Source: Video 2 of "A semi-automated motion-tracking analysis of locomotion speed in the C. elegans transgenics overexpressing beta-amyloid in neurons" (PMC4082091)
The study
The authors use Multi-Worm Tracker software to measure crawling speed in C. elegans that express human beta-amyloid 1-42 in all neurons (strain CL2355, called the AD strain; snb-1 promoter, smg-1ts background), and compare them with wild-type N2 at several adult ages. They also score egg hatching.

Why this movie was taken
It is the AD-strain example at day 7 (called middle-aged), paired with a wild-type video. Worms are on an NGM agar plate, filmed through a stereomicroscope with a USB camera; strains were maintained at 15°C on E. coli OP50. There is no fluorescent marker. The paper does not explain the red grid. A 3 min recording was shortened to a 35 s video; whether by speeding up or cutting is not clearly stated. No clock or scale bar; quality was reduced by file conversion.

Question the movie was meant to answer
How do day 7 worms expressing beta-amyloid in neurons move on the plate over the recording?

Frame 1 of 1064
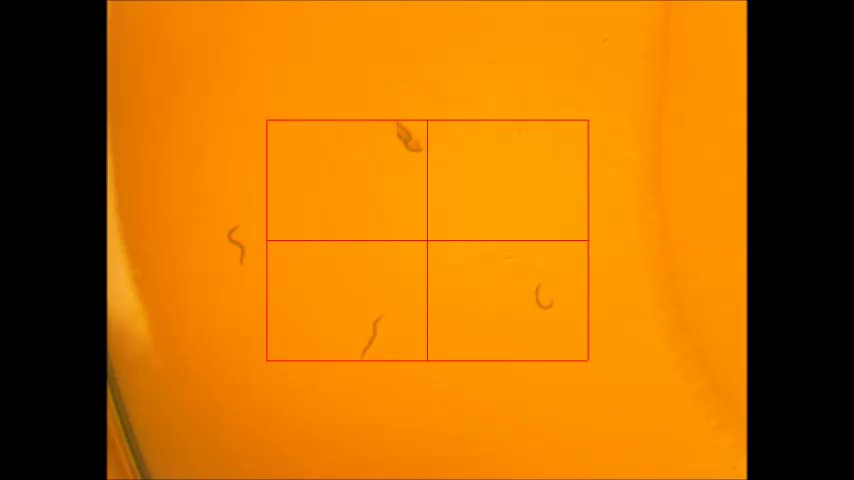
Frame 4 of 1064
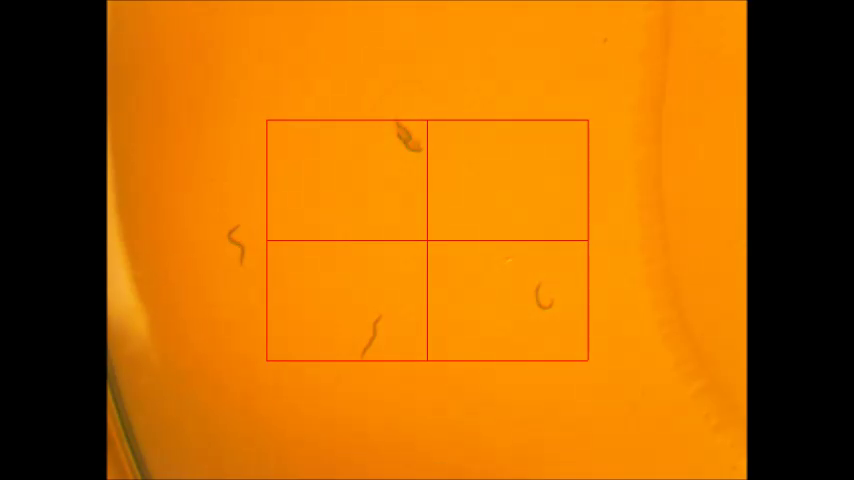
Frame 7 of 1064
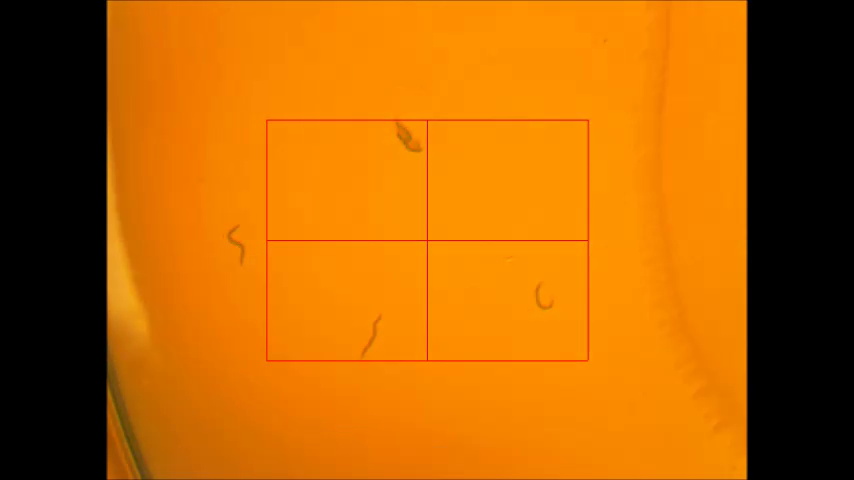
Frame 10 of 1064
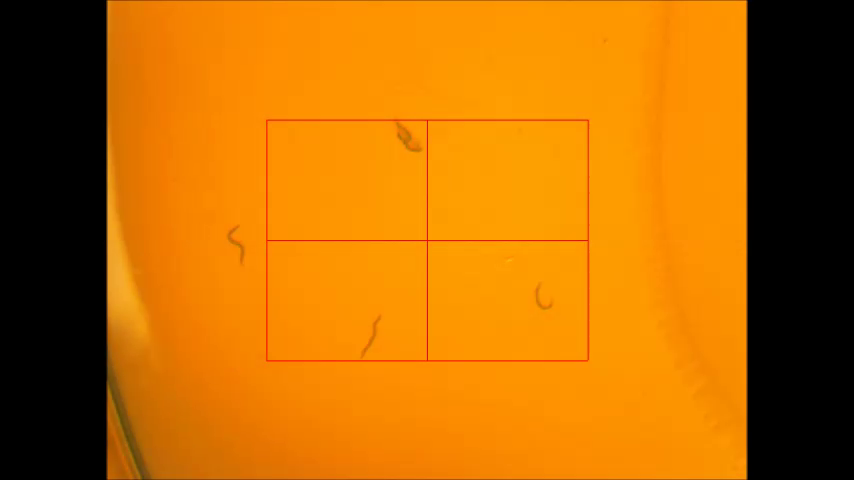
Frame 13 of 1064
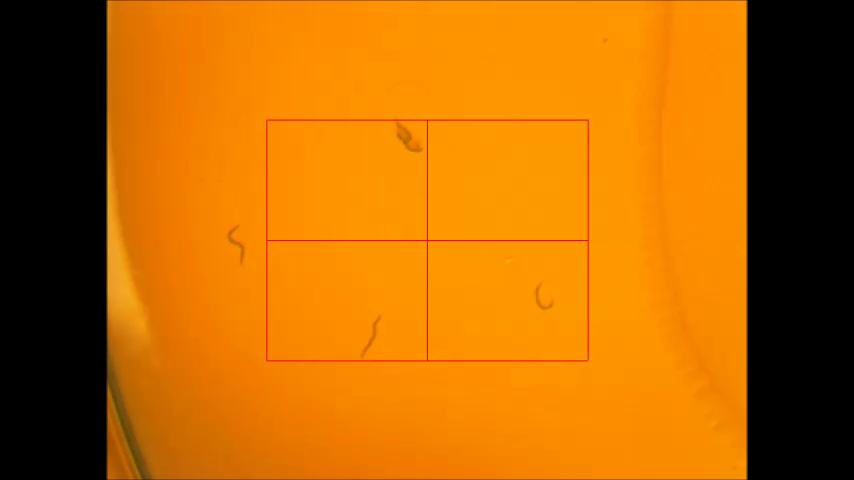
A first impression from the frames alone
The worms may be off the bacterial lawn, which would make food-induced dwelling a poor explanation for their stillness. Seen: a fixed, feathered curved edge crosses the side of the field away from the plate wall. It bulges toward the worms and curves in the same sense as the wall. All the worms lie in the strip between the two, and none crosses the edge. Inference: if the edge is the OP50 lawn margin, the lawn centre is on the far side and these animals are on bare or thinly seeded agar. Established: wild-type worms generally move faster off food than on it, and adults removed from food usually search. Low movement off food would then point to weak locomotor drive, weak muscle, poor food search or starvation quiescence rather than dwelling. My earlier notes offered dwelling as an explanation without using this edge. The edge could instead be a reflection of the plate rim, a moisture line or the border of a thin lawn.

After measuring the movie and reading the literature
Amyloid worms filmed off their food, controls on
In the one amyloid movie, all five labelled, nearly motionless worms lie outside what is very probably the edge of the bacterial food patch, while the worms in the one companion wild-type movie crawl inside such an edge, so settling down to feed is an unlikely cause of the stillness in this field and the two movies are not matched for food.

Bacteria were never imaged directly and no on- and off-lawn comparison of this strain exists here, so the food reading is an inference from matched images and the cause of the stillness is untested.

The food position matters because wild-type C. elegans crawl faster on bare agar than on bacteria, 219 against 31 um/s in one study. Stillness off food is hard to call feeding-related dwelling.

The observation holds. A fixed, toothed ridge crosses the amyloid movie on the side away from the plate wall, shifting at most 1 px in sampled frames. All 4 worm objects, 5 worms by the authors' labels, lie outside it by 132-426 px, and none crosses. Two show no movement above 0.7 px and could be dead; two change posture without crawling away.

The wild-type movie shows an edge of the same kind. Both have a dark ridge and a darker enclosed side: steps of 8.7 and 7.6 grey levels, not seen on shifted arcs. In wild type the enclosed side carries winding marks, and 43 of 43 detections, repeated sightings of a few animals, lie there. That side is the lawn. By the same signature the amyloid lawn lies away from the worms. A wall reflection is unlikely because the edge is not concentric with the wall features.

Some measurements do not help. The amyloid lawn side shows no marks, 0.27 against 0.47-0.58. A test that worms make the marks in wild type was mixed, one path of two. A thin bacterial film outside the margin cannot be excluded. 

So the published example movies, one per strain, differ in food position as well as genotype. This should not by itself make wild type look faster, but the comparison is not matched. It is not absolute: in Fig. 3A 1 of 6 wild-type worms lies off the lawn and evidently moves, and one on-lawn wild-type worm stays almost still. Nothing here shows how the other recordings behind Fig. 2 were placed.

The paper prints the edge in Fig. 3 without labelling it and reports speed without reference to food. The nearest study, PMC11430350, found slower neuronal-amyloid worms on unseeded plates, so poor off-food movement is known in kind; only the mismatch in these movies is left as new.

General weakness is the simplest cause. Food-search failure or starvation quiescence would need feeding history, longer films, and CL2355, smg-1ts and N2 scored on and off the lawn.

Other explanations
1. Reflection, meniscus or plastic feature: about 0.05. For: arc curves the same way as the wall. Against: not concentric, toothed, and matched by the WT edge. The wall arcs are short, so their fitted radii are imprecise. 
2. Lawn on the worm side: about 0.07. For: AD far side lacks marks. Against: brightness order is the reverse of WT, the arc encloses the far side, and the worm side lacks marks too (0.31-0.38). 
3. Worms on a thin spread film, dwelling: about 0.12; not excludable at this quality. 
The following are causes, compatible with the main reading and with each other: 
4. Starvation quiescence: about 0.1; feeding history unknown. 
5. Worms placed beside the lawn and never moved off: about 0.3. For: clumped pair. Against: no transfer mark shown; absence of marks on bare agar was not validated by a positive case. 
6. Weak food search: about 0.12; placement and time off food unknown. 
7. Moribund or dead worms: 2 of 4 objects show no movement above about 0.7 px, so death cannot be excluded for these; the other two change posture and are alive.

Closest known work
Nearest: PMC11430350 (opened). Pan-neuronal snb-1p::Abeta and rgef-1p::Abeta worms on UNSEEDED plates had lower mean speed than the mCherry control on days 4, 8 and 12, and food-induced slowing was diminished on day 8. Same: neuronal Abeta1-42, slow off food. Different: newer strains, controlled food. Left as new: only that the example AD and WT movies of the 2014 paper differ in food position. 
PMC2373883 (opened): N2 219 um/s without food, 31 on OP50; no Abeta. 
PMC4814519 (opened): food changes several movement measures; no Abeta in the passages read. 
PMC4875951 (opened): daf-2 worms slow on and off food and fail to disperse when deprived. 
PMC3818405 (opened): worms removed from food often travel directionally. 
PMC10752585, PMC7057233, PMC3519830: search results only. In nine searches no paper was seen that re-examines these movies.

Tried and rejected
First concentricity comparison used highlight points clipped by the black bar (rms 6.9); replaced by unclipped fits, same conclusion. First WT edge fit failed (rms 22 px, jumped to the grid); retraced by continuity. Texture near black borders was contaminated and replaced; its 'WT outside' value (2 blocks, flattened by compression) was not used. Worms making the WT marks: mixed result, so the marks are described, not proven as fresh tracks. Absence of marks as proof of bare agar: rejected, no positive case. Transfer mark near the clump: only compression blocks and a faint arc. Real elapsed time not used, as speed-up is ambiguous.

